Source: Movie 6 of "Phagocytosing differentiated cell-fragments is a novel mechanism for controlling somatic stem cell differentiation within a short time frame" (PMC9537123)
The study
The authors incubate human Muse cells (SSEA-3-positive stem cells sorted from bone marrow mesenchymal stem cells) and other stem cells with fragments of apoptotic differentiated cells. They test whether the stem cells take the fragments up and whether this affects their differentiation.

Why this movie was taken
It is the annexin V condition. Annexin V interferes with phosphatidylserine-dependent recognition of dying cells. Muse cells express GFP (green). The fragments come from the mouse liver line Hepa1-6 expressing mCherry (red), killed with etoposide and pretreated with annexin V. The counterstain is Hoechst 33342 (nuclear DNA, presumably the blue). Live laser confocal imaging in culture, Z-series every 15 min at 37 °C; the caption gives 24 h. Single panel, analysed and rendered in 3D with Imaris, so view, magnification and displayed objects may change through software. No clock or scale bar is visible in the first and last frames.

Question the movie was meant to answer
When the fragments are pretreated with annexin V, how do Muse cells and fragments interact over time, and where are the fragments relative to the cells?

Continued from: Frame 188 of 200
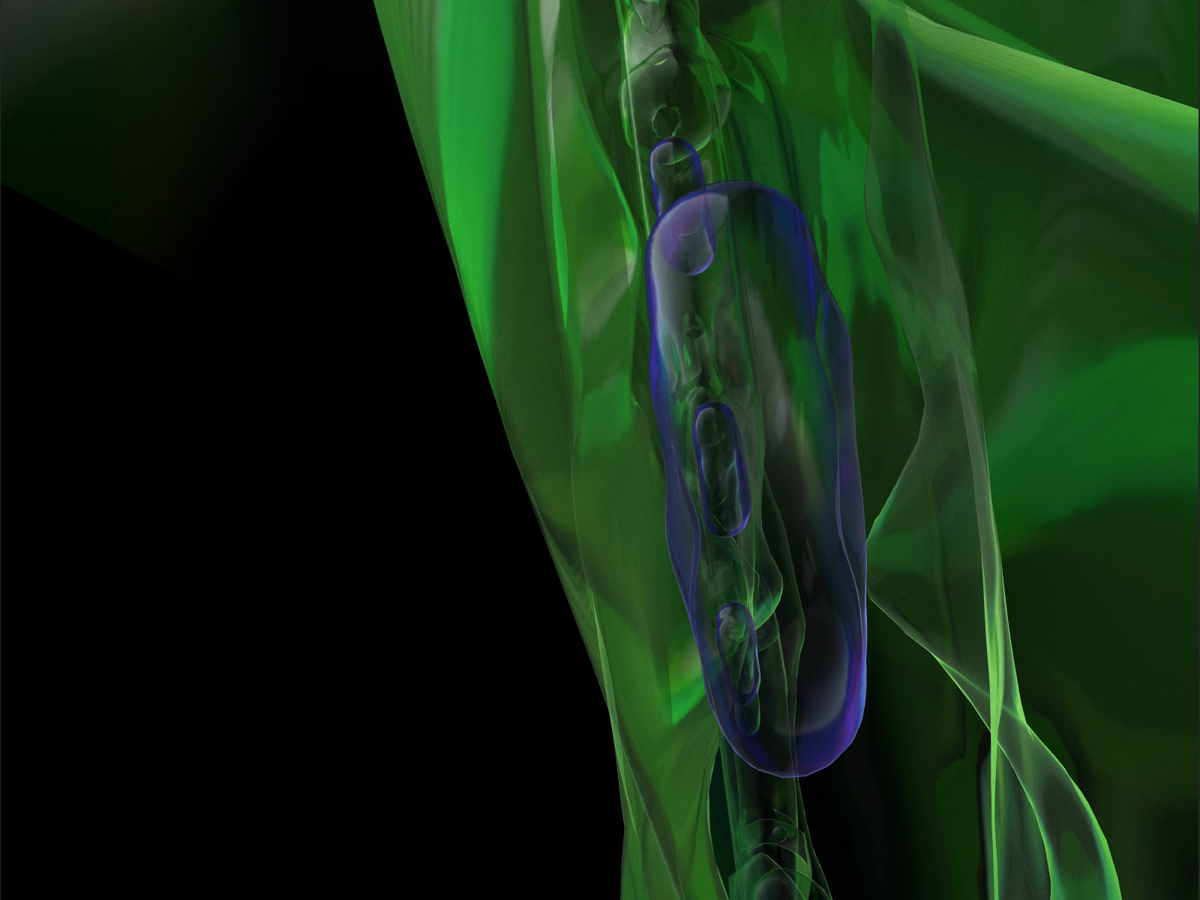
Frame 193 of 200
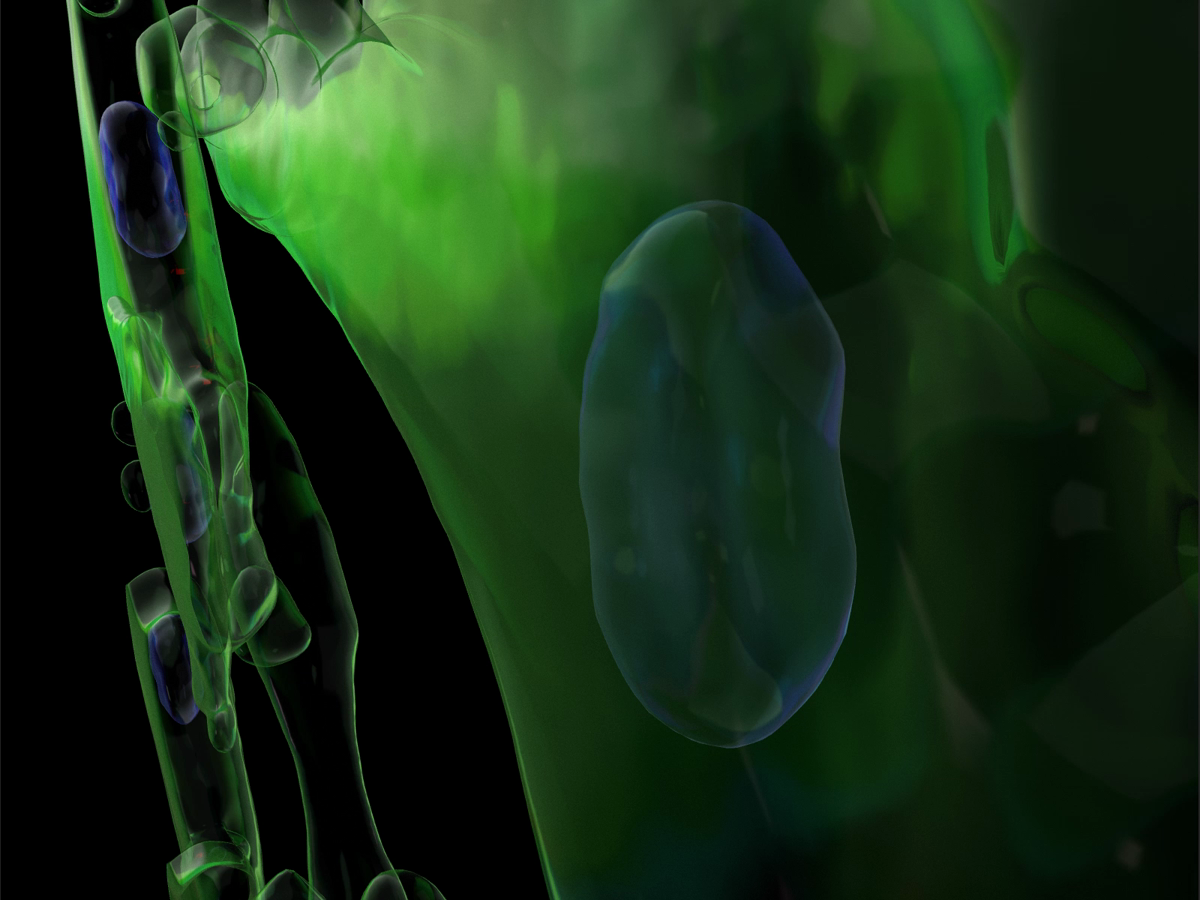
The Muse cells still appear held at the same moment, but the view swings the distant group clear of the foreground nucleus and gives the best look yet at where their cargo sits. Several mCherry specks lie just below the uppermost distant nucleus, between the GFP-marked upper and lower boundaries. They stay there as the view turns, which strengthens the case that some fragments entered cells despite annexin V, probably into small perinuclear phagosomes. Some lie close to a boundary or fold, however, so a surface pocket or a cleft between cells remains possible.

An open gap now separates this group from the foreground cell, and the lowest distant nucleus has its own offset outline, so my "one thin layer" was really separate, partly overlapping flat cells. Some rounded GFP outlines project beyond the cell margins without mCherry, making them more likely blebs or neighbouring cell contours than cargo-filled vacuoles. The broad, creased foreground nucleus shows no clear mCherry beside it.

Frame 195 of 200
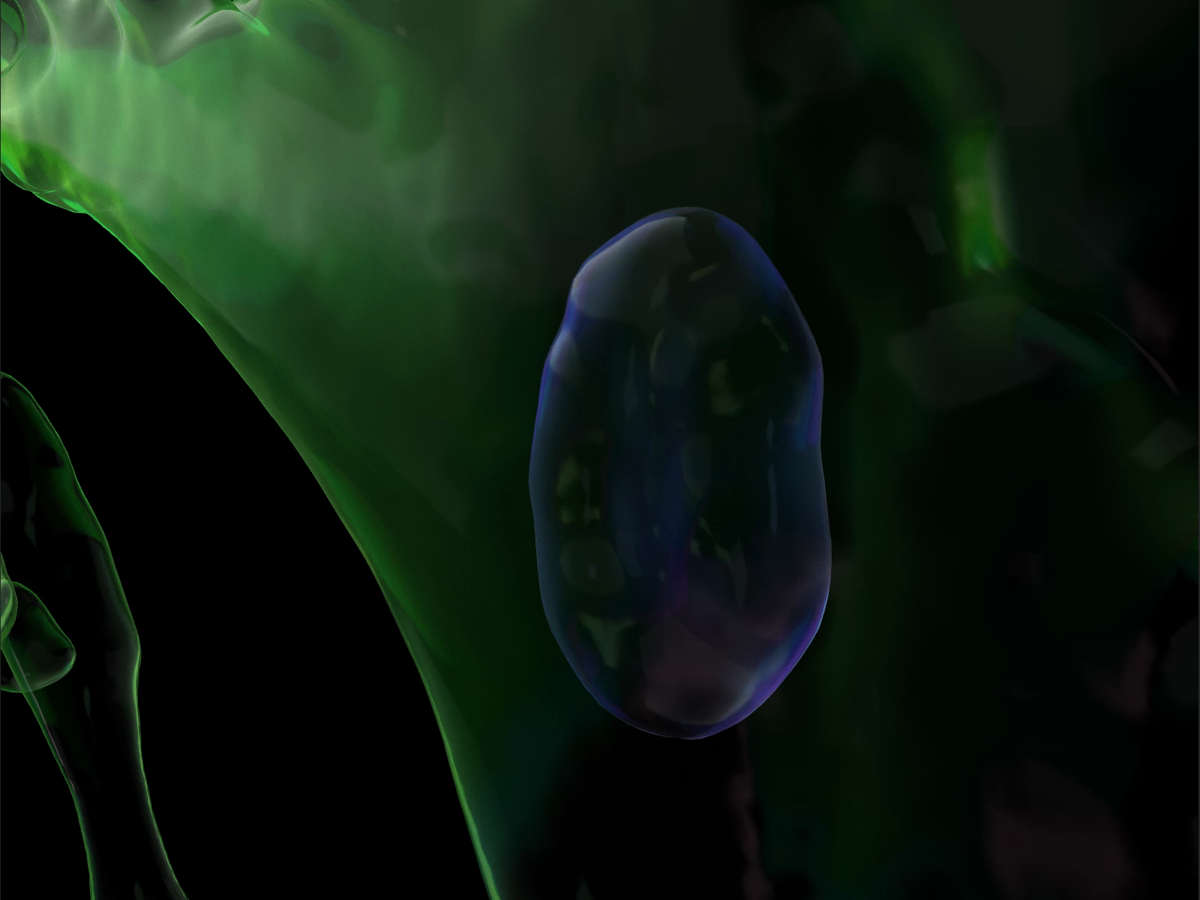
The Muse cells still appear held at the same moment: the distant group slides out of view because the viewpoint turns, so losing its mCherry specks is not clearance. Just before they leave, the specks still lie below the uppermost nucleus, one near its lower end and others beside a pale fold, all between the GFP-marked boundaries. That modestly supports uptake of small fragments despite annexin V, although those near the fold could still occupy a surface pocket.

The foreground cell keeps a smooth, inward-curving margin along the cell-free gap. In spread stromal cells such a margin often reflects contractile actin bundles strung between adhesions, though perspective may exaggerate the curve. Its nucleus stays broad and creased. The faint reddish tint at the nucleus's lower end also appears as patches beyond it and forms no discrete body, so it is probably a rendering effect rather than mCherry cargo entering the nucleus.

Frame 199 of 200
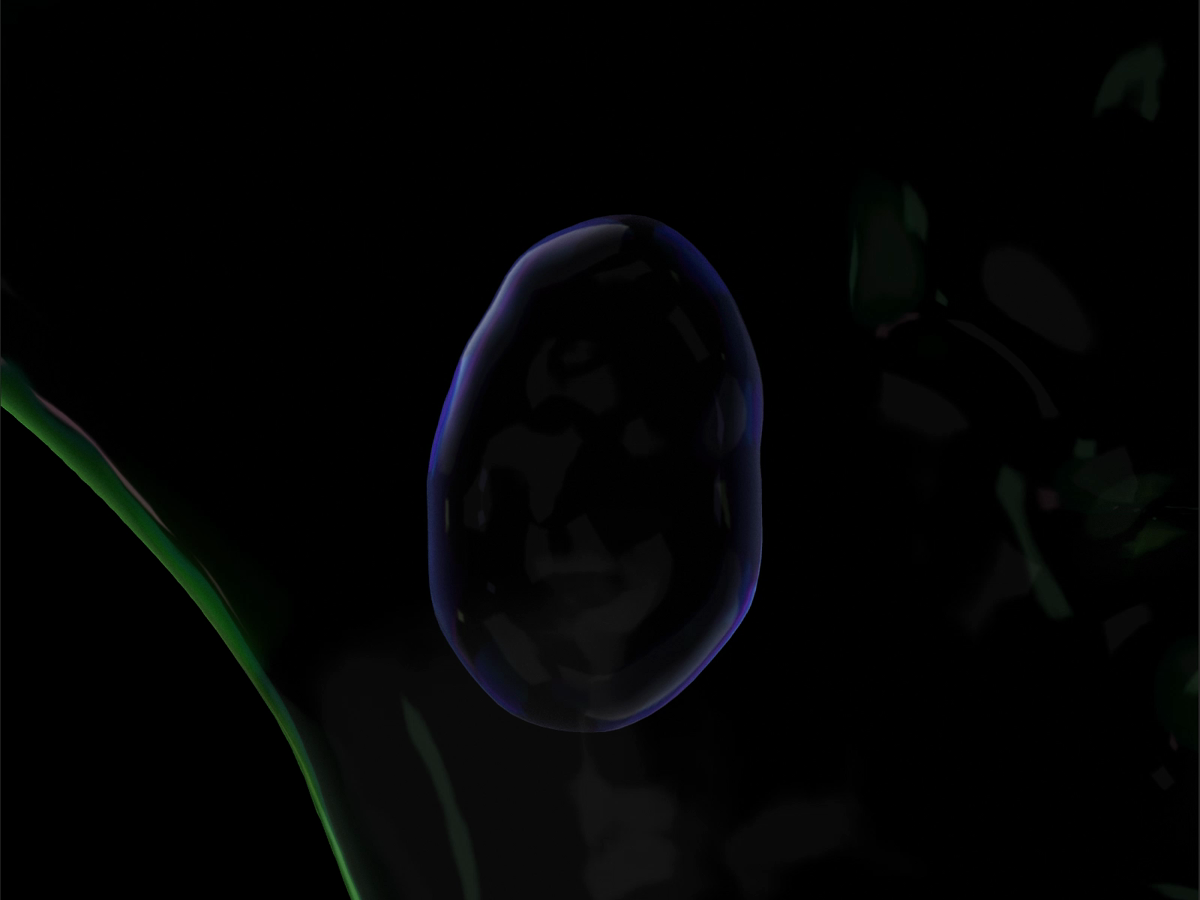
The Muse cells still appear held at the same moment. The turning view dims the GFP without the foreground cell losing cytoplasm, since its inward-curving margin along the cell-free gap persists. Its nucleus broadens a little while keeping its length, as a flattened disc would when turned toward its face. Shallow dents remain in the nuclear outline, but most marks inside it shift or vanish, so I probably read too many of them as envelope creases.

The reddish tint slides off the nucleus toward the cell margin, which supports a rendering effect rather than nuclear cargo. The tiny reddish speck among the distant GFP patches is too faint to assign to a fragment.

No distinct mCherry body touches this nucleus, as expected, since the cell carried no obvious cargo when the full signal was last shown. The matching close-up in the companion movie without annexin V shows a nucleus packed round with mCherry, which points to less uptake here, but each view follows one selected cell. Overall, Muse cells still bind and carry annexin V-treated fragments and probably take up some small ones; proof needs cross-sections, and the size of any reduction needs matched counts of many cells.

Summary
Muse cells are motile stromal stem cells that meet apoptotic Hepa1-6 fragments by crawling and extending processes. About one early frame in five repeats the one before, so frames 1–102 hold 81 time points, about 20 h at 15 min each; this is my inference, as no clock is shown. At the start many cells are compact or scalloped, and only about 18% of the mCherry lies over Muse cells. By frames 27–42 (about 5–8 h), elongated, branched cells reach fragments and bring some to the cell body, and the share rises to 63% and then 88%. From frame 63 (about 12 h) it stays near 96–98%, as perinuclear clumps and fine puncta. In frames 89–102 (about 17–20 h), clumps and even some puncta separate from their carriers, so much cargo was probably surface-held. mCherry shows no clear clearance; its sudden drop at frame 102 is probably a display change. From then on cell positions stay fixed while rendering and viewpoint change, so later frames add spatial information only.

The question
The movie answers partly. Muse cells still contact, bind and carry annexin V-pretreated fragments (frames 27–77), and exchange or drop some (89–102), so association is often reversible. Fragments lie mainly over or beside cells, often near nuclei. The best evidence for uptake is a GFP-excluding, mCherry-edged pocket that follows one nucleus from about frame 45 and finally shows Hoechst (98–102). Side views (159, 184, 193) show small mCherry specks between GFP-marked boundaries at nuclear height; folds or clefts remain possible. The large clumps are never localised in depth, and the final nucleus (199) belongs to a cell with no obvious cargo. The companion movie without annexin V, rendered in a similar way, keeps large mCherry masses around many nuclei where only specks remain here. That suggests annexin V reduced retained cargo, but its field holds more cells, most of its mCherry (76%) is already over cells at the start, and display settings may differ.

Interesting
One fragment travels nearly two nuclear lengths back along an arm that stays extended (34–42); another comes in as a process shortens (22–25). The first fits retrograde actin flow, or motors if already enclosed; the second fits retraction, perhaps with a push from a neighbour. Residual phosphatidylserine or receptors such as ITGB3, LRP-1 or RAGE, reported in Muse cells (PMC11983611), could provide the grip. I am fairly sure of the transport, not of the receptor. Inhibit myosin II or block integrins, and measure residual phosphatidylserine with a fresh probe.

Neighbouring Muse cells appear to exchange clumps, and one leaves most of its puncta beside a neighbour (89–102). Cells may compete for surface-bound remains, or release and re-engulf them. I am moderately sure of the relocation, since overlapping cells complicate ownership. Mix two Muse colours with pH-sensitive fragments, and quench external fluorescence.

The small Hoechst-stained body against one nucleus (109–134) lies where the long-lived pocket was. Exclusion of GFP and an mCherry edge make apoptotic DNA in a vacuole likelier than a nuclear bud, though Hoechst appears there within one step, unexplained. A second pocket appears at frames 99–102 as the nucleus beside it becomes notched. My confidence is moderate. Lamin staining, a vacuole-membrane marker and mouse- versus human-specific DNA probes would settle it.

